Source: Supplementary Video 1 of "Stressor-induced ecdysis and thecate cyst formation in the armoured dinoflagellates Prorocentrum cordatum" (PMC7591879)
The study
The authors expose laboratory cultures of this single-celled marine alga to short stressors (among them centrifugation, cooling, heating, salinity or pH shifts and chemicals) and examine ecdysis, the rearrangement of the cell covering. In untreated cells this covering consists of membranes and cellulose plates (the theca).

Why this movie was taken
It is part of the basic live description of cells undergoing ecdysis, alongside still images and electron microscopy. Single panel, transmitted light, natural colour, no fluorescent marker mentioned for the videos. Filmed on an inverted microscope with a digital camera at 2 frames per second, then cropped and sped up to 25 or 30 frames per second; many frames in the file are duplicates. No clock or scale bar is visible in the frames supplied. The strain, the treatment and the time since treatment are not stated for this clip. Microscope illumination may heat the cells.

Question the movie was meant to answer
What happens to the shape, position and outer covering of the cells over time, and do any cells move?

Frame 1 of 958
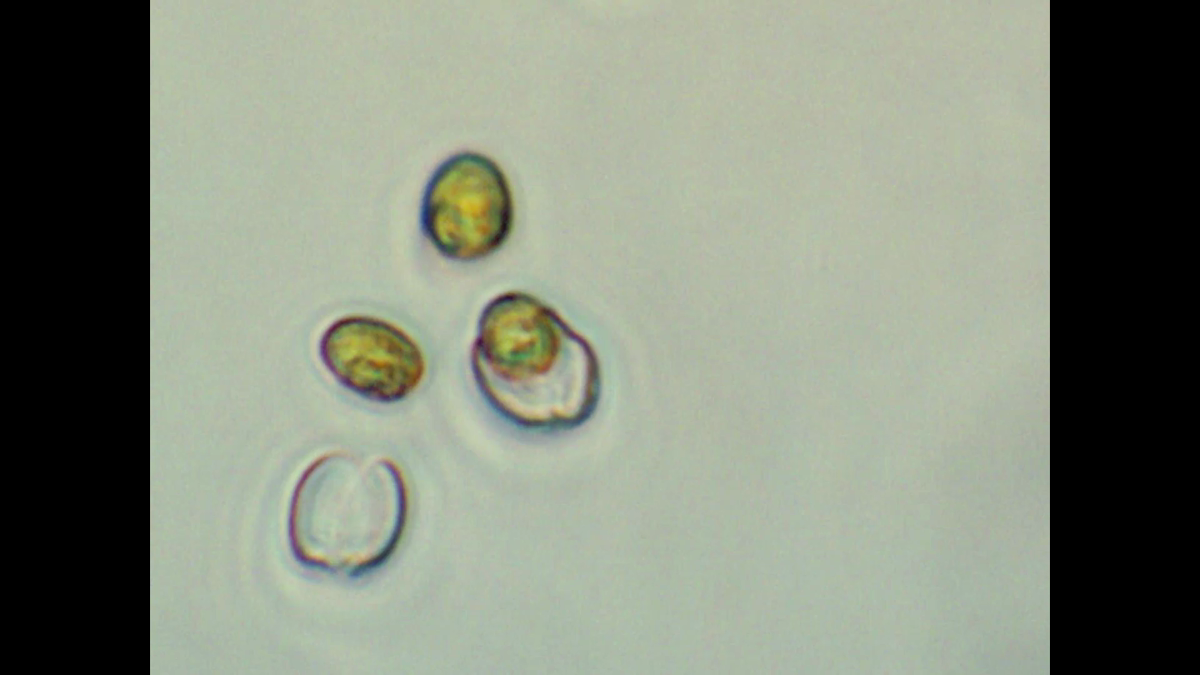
Prorocentrum cordatum lives inside an armour of two large cellulose valves, formed in flattened vesicles beneath the plasma membrane and joined along a suture. Two flagella normally emerge from a pore at the valves' anterior end and drive swimming. At ecdysis, known from other work on this species, the cell discards its plasma membrane, the outer vesicle membrane and the plates, and the inner vesicle membrane becomes its new plasma membrane (PMC4178496). The study asks how stress triggers this rearrangement; this clip can show how a cell leaves its theca and whether it moves afterwards.

Ecdysis is already under way. One cell is caught between armour and open water: its rounded, golden-brown body, coloured by chloroplast pigments, bulges out through one end of a theca whose remainder is clear. Nearby, a fully empty theca keeps its shape, as expected of stiff cellulose, and gapes at one end. Both thecae carry a small notch opposite the gape or the cell. In a close relative the flagellar pore sits in a V-shaped indentation (PMC12125498), so the notch is possibly the flagellar end, which would mean cells exit from the rear.

The other two pigmented cells are somewhat smaller than the gaping empty theca and show no separate wall. That does not tell whether they have shed, because an intact theca fits its cell closely; their oval rather than spherical outlines would suit armoured cells. A single frame cannot show whether any of them is moving.

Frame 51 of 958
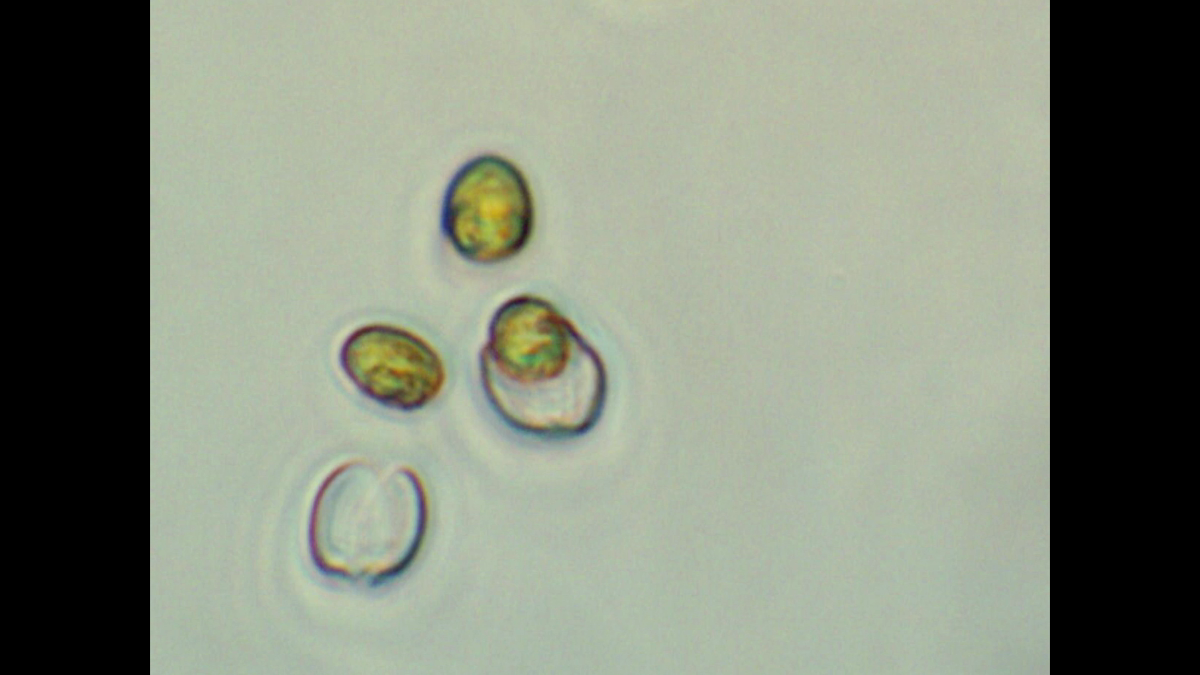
The half-emerged cell and its theca make a brief movement of their own. The nearer free cell and the empty theca shift together by the same amount; since a dead shell cannot swim, this is drift of the whole field, and the nearer cell shows no motility. The farther free cell departs slightly from that drift, easing about a tenth of its length away from the emerging pair and then partly back, too little to separate weak flagellar beating from a local current.

Partway through, the emerging pair alone blurs while its neighbours stay sharp, then reappears set back against the drift by roughly a twelfth of the cell's diameter and slightly tilted, its notch less distinct. Its theca travels with it, so the cell is still held there. A flagellar stroke or a sudden release of tension between cell and shell could probably cause such a jerk; no flagella are resolved, and transient sticking to the glass is also possible.

Exit itself has not advanced: the cell's shoulder stands out more clearly beyond the theca's rim, but only because of the tilt, and the clear gap behind the cell is no longer than before. The unchanged outline of the empty theca fits rigid cellulose.

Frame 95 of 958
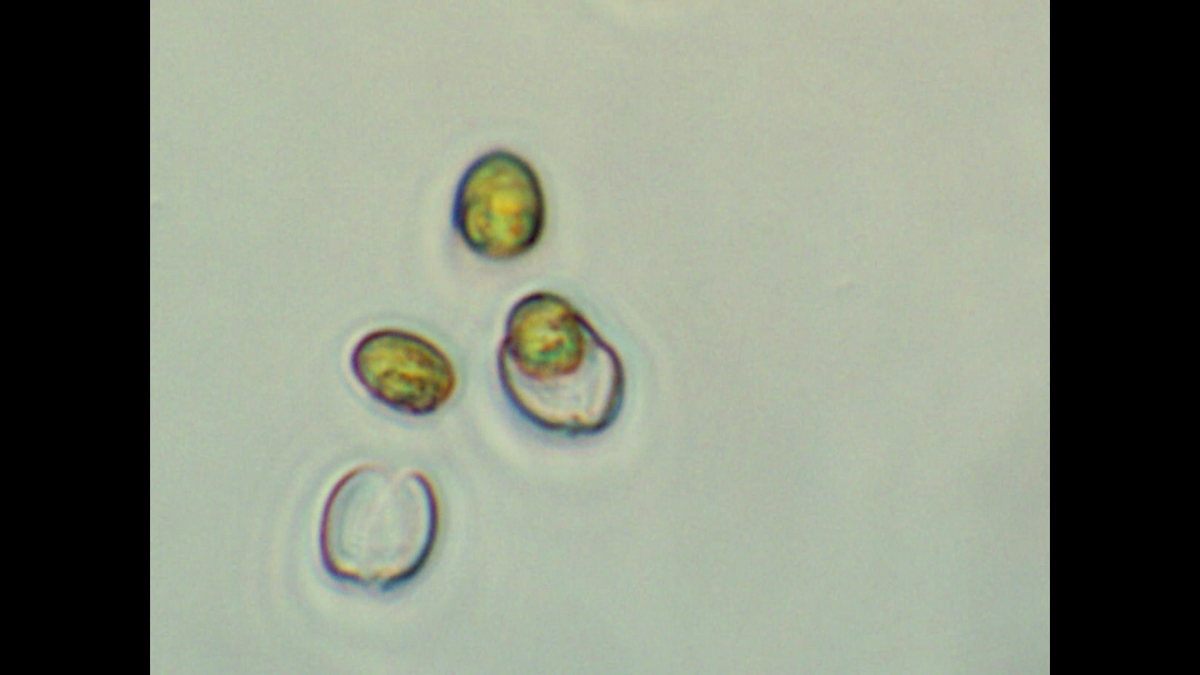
Ecdysis stays paused on the threshold: the emerging cell makes no measurable progress out of its theca, with about the same part still inside the rim and the same clear space between it and the notched end. The body keeps its rounded outline, so this movie shows no squeezing or swelling that would push it out. The cell is probably still held by the narrow opening or by residual contact with the valves, though nothing here separates these.

The jerk seen earlier is not repeated. The nearer free cell and the empty theca move exactly together, which marks the drift of the whole field and suggests that both rest on the glass. The emerging pair and the farther free cell share only part of that motion: each also slips nearly a tenth of a cell width away from the stationary two. A slow local current past objects that are not stuck down could do this, and so could very weak flagellar beating. The emerging pair rolls a little as it goes, making its notch distinct again, which supports tilt, rather than a change in the wall, as the cause of its earlier fading. Neither free cell turns, darts or changes shape.

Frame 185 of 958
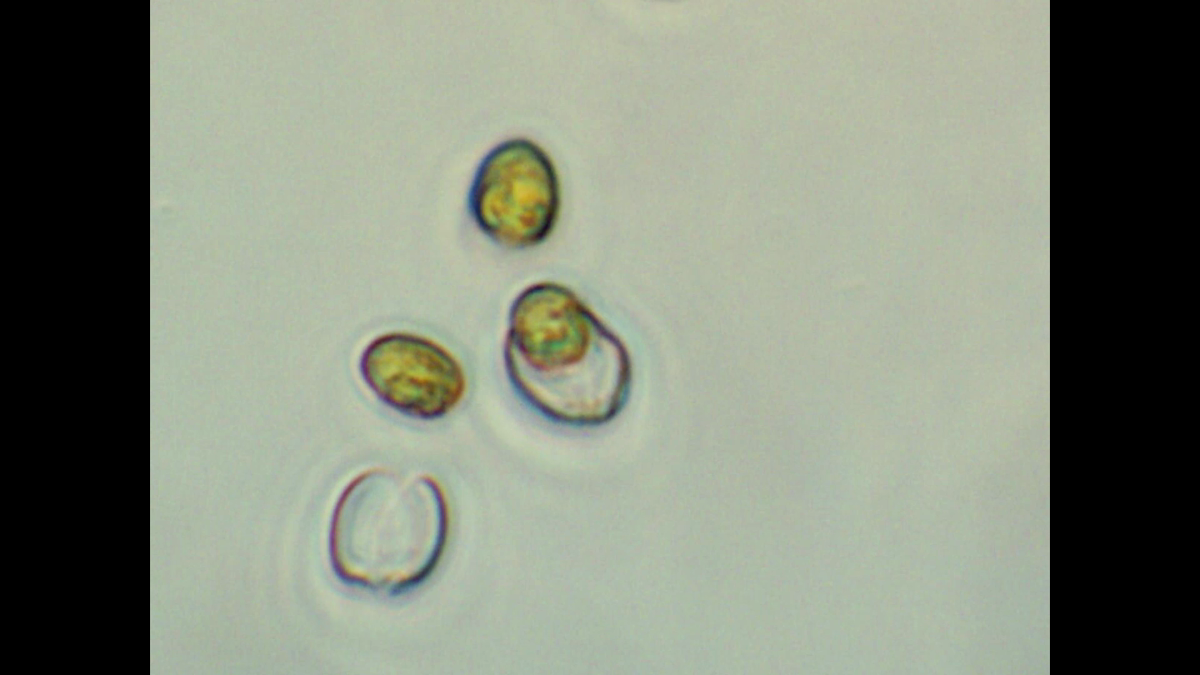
Ecdysis is still stalled. The emerging cell keeps the same length beyond the rim and the same clear gap behind it, with no change in its rounded body. Its theca again turns slightly as the notch fades, taking the cell with it, so the two still behave as one unit. Whatever loosened the cell from most of its armour, this movie shows no further force expelling it; it may be waiting for remaining contacts to give way.

The two groups keep separating. The empty theca and the free cell nearest it stay fixed to one another and move only with the field, while the emerging pair and the farther free cell each slip away from them by about a sixth of a cell diameter, widening the gaps. The farther cell also tilts and looks slightly more angular, the first slow turn by a free cell. Rolling of an asymmetric body in a slow current probably explains this better than remodelling of its covering. Weak flagellar beating remains possible, but neither free cell makes the dart or sustained spin expected of normal swimming.

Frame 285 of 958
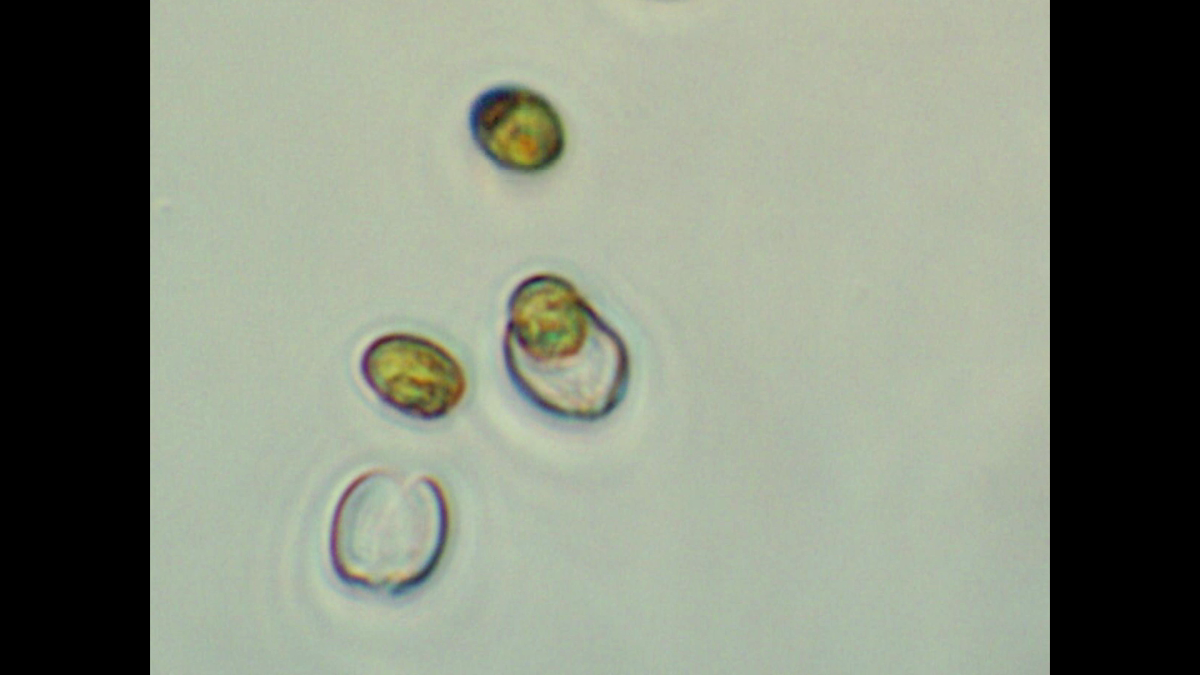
The farther free cell is now moving on its own. It travels a little over half its body length away from the emerging pair, speeding up as it goes, and tumbles: its oval outline shortens to nearly round, then lengthens again along a different axis. A dark cap comes into view at one end, most likely plastid or other cell contents seen from a new angle. An oval body rolling end over end explains this better than a change in its covering.

The other free cell and the empty theca hardly move, so stage drift is ruled out. The emerging pair shifts slightly the same way, which still allows a local current, with the nearly still objects perhaps touching the glass. Yet the acceleration and turning make weak flagellar beating more plausible than before. No flagella are resolved, and this remains far from a clear swimming run.

Exit is still stalled: the emerging cell keeps its place in the rim and the clear gap behind it.

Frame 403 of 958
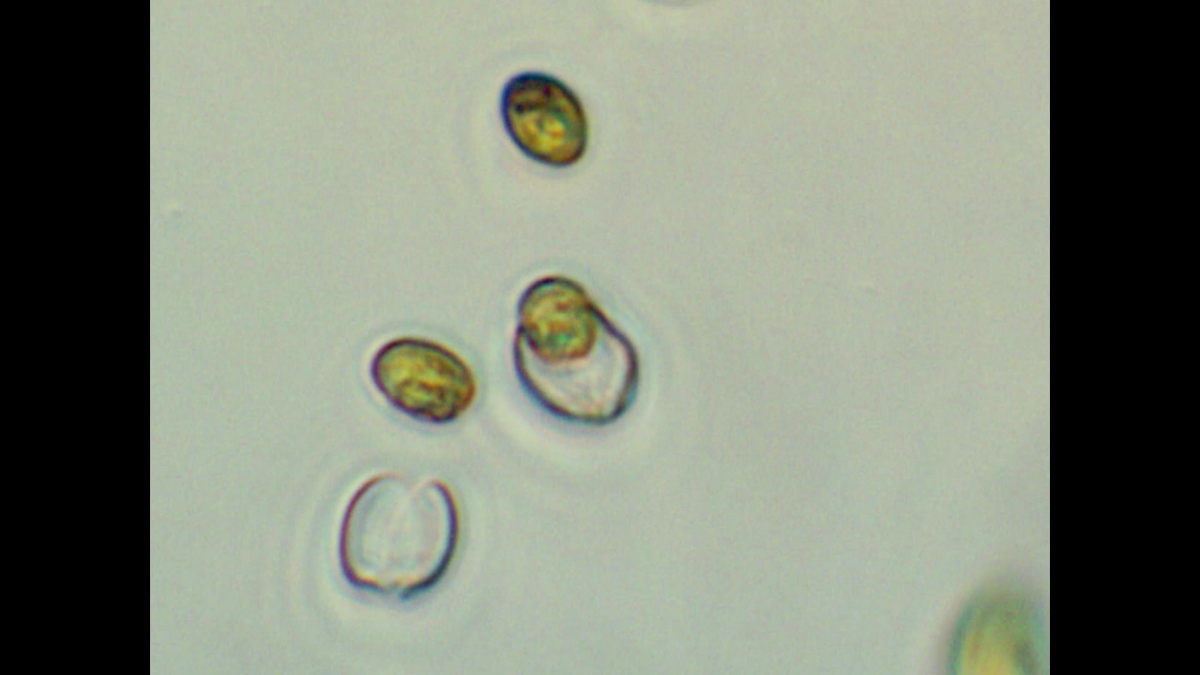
The farther free cell's burst of movement dies away. It first edges on alone and turns its long axis a little, then slows until most of its motion is the slow drift shared by the empty theca and the other cells. The dark region stays at the same end as it turns, which fits cell contents rather than a newly forming covering. Brief, weak flagellar beating or a passing local current could each have moved it; the stop does not decide between them.

Other bodies move much faster. A large, faint shadow passes near the field's edge mid-interval, shifting by more than a body length between successive views while the others barely creep; it is probably a swimmer far out of focus. Late in the interval a pigmented cell enters at the edge just as suddenly, the best candidate so far for active swimming, although a single sighting gives no path. It too lies out of focus, so its large apparent size cannot show whether it still wears its theca.

Exit remains stalled: the emerging cell keeps its depth in the rim and its rounded shape, so shedding the armour is evidently not one continuous push.

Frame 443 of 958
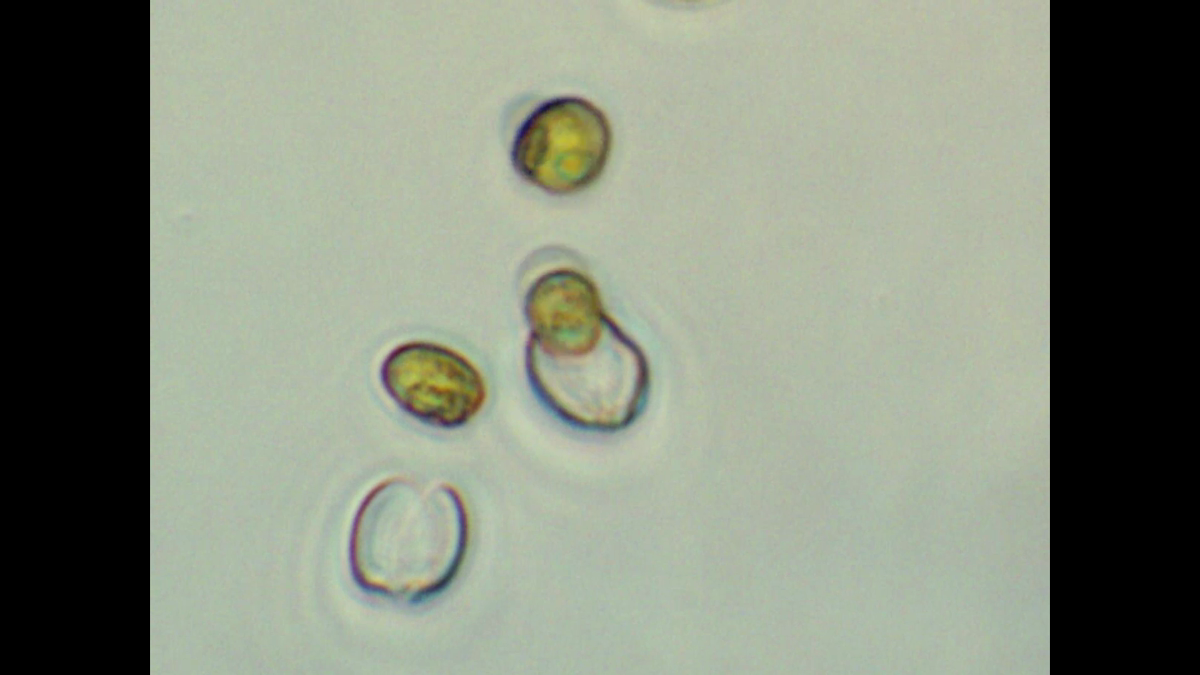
The emerging cell starts to leave. The clear gap behind it first widens very slowly over the second half of the interval; then, near the end, the cell jerks outward by about a tenth of its diameter while its theca stays with the drift. Together these move it about a seventh of its diameter farther from the back of its theca, though tilt may contribute. The stall is therefore breaking by creep followed by a jump.

Almost at the same moment, the farther free cell darts about a quarter of its length toward the pair and turns from oval to nearly round, probably showing another face. Opposite motions beside nearly still neighbours rule out stage movement; flagellar beating in both cells, or a brief local current, could be responsible.

A pale crescent now borders each moving cell but neither still neighbour. Rapid motion leaving a double image is likely; a separating membrane is possible and should persist if real.

The newcomer meanwhile sweeps along the field's edge and out of view while the others creep, which now makes swimming its best explanation.

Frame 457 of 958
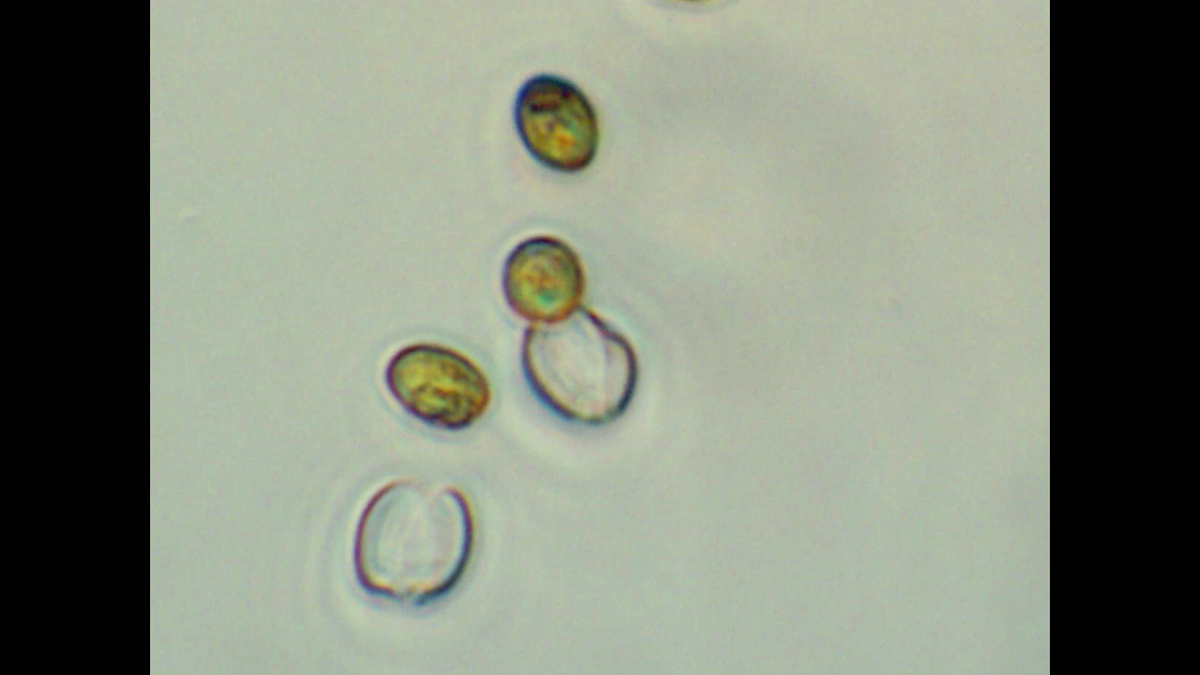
The stall breaks: the emerging cell slips out of its theca in two quick steps. In the first it moves outward by nearly a third of its diameter while the theca stays put, so its body, nearly circular and apparently undeformed, reaches the rim and leaves the shell essentially empty. In the second it moves on by about a sixth of its diameter, and the theca swings along with it by a similar amount, its outline changing with the tilt. A free shell should have stayed behind, so a remaining membrane or sticky contact probably tethers the two; a shared current is less likely because the empty theca and nearer cell do not move. The cell then rests at the mouth.

The pale crescents vanish once the cells rest, so they were overlapping images of successive positions, not separating membranes.

The farther free cell springs back from its earlier dart, almost to where it began among its neighbours, and turns from round back to oval, its dark contents at the end away from the pair. Reversed flagellar beating or an elastic hold on the glass would each give such a return. Because it and the emerging cell move the same way at first, a local current reaching both remains possible. A faint, defocused shadow crosses nearby, possibly a swimmer above, but appears only after the main jump.

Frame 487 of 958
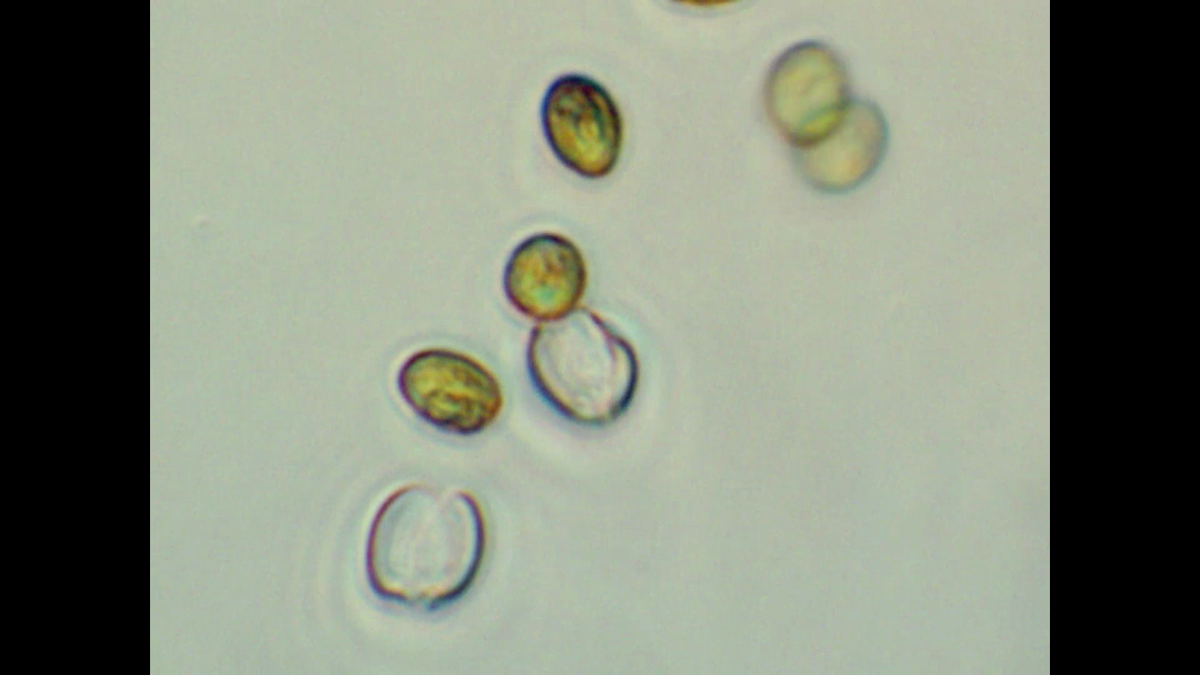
A cell swims in close to the emerging pair, the movie's clearest motility so far. It enters at the edge late in the interval, smears as it travels, then turns sharply near the farther free cell, while its neighbours barely creep. The two pale, overlapping discs are most likely this one cell at successive positions, because each is half-dense and one sits exactly where the cell had just been. In its sharpest view it is an oval about as long and broad as the farther free cell's broad face, larger than the round emerging cell. Its covering cannot be read from the lack of a separate wall, because a theca fits an intact cell closely. Flagella must be driving it, although they are not resolved.

Exit goes no further. The theca swings briefly away and back about its mouth as the swimmer arrives, while the emerging cell moves only about half as far and returns with it, which supports a remaining flexible tether; the swimmer's wake or the emerging cell's own beating could have nudged them.

The farther free cell slides about a quarter of its length, faster than the shared drift, and rolls slowly, without a dart.

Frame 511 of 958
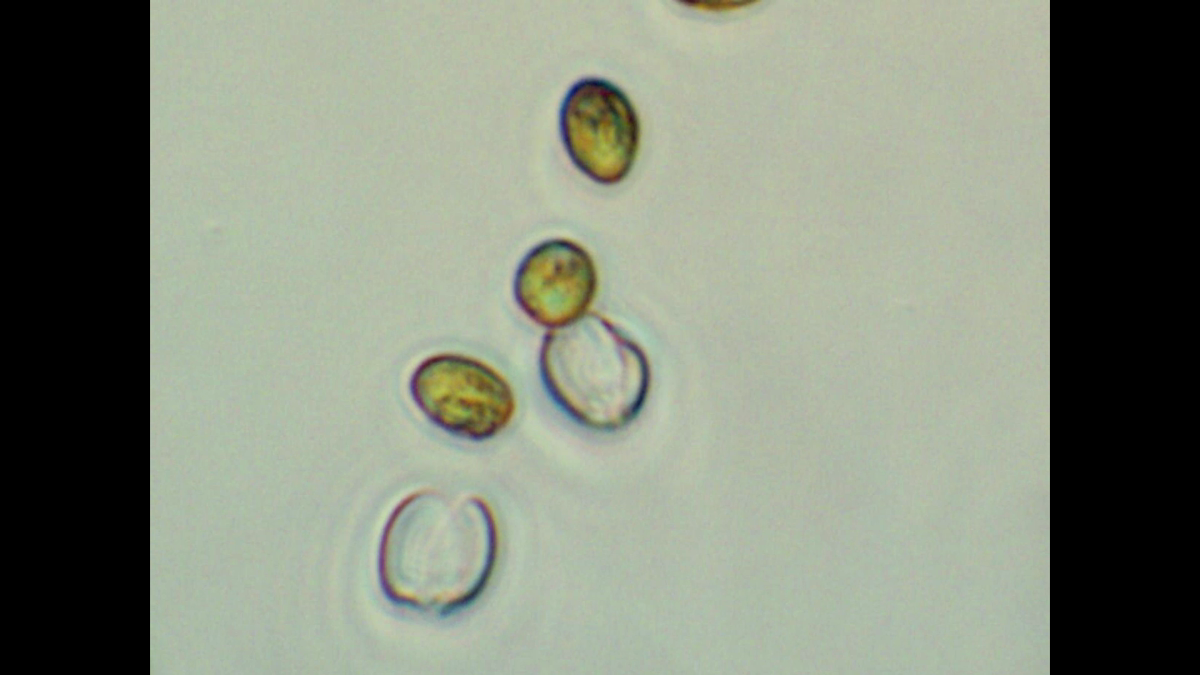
The visiting cell swims away, so at least one cell here is fully motile while its neighbours are not. It advances in steps of up to about one body diameter, moving away from the emerging pair, grows more blurred as it leaves the focal plane, then vanishes within one recorded step. Its successive positions join into a single path, confirming that the paired pale discs were one moving cell. Whether it still wears its armour cannot be told: it shows no separate wall, but neither would an intact cell in a close-fitting theca, and defocus enlarges it as it goes. It is therefore as likely to be an ordinary armoured swimmer as a cell that has shed and kept its flagella.

The emerging cell and its theca stay joined at the rim, drifting with the empty theca and nearest free cell. Slight changes in the cell's visible contents and the theca's notch suggest a small roll. The swimmer's departure does not visibly disturb them, making its wake a less likely cause of the theca's earlier swing. The farther free cell again slides slightly faster than the rest, without a dart.

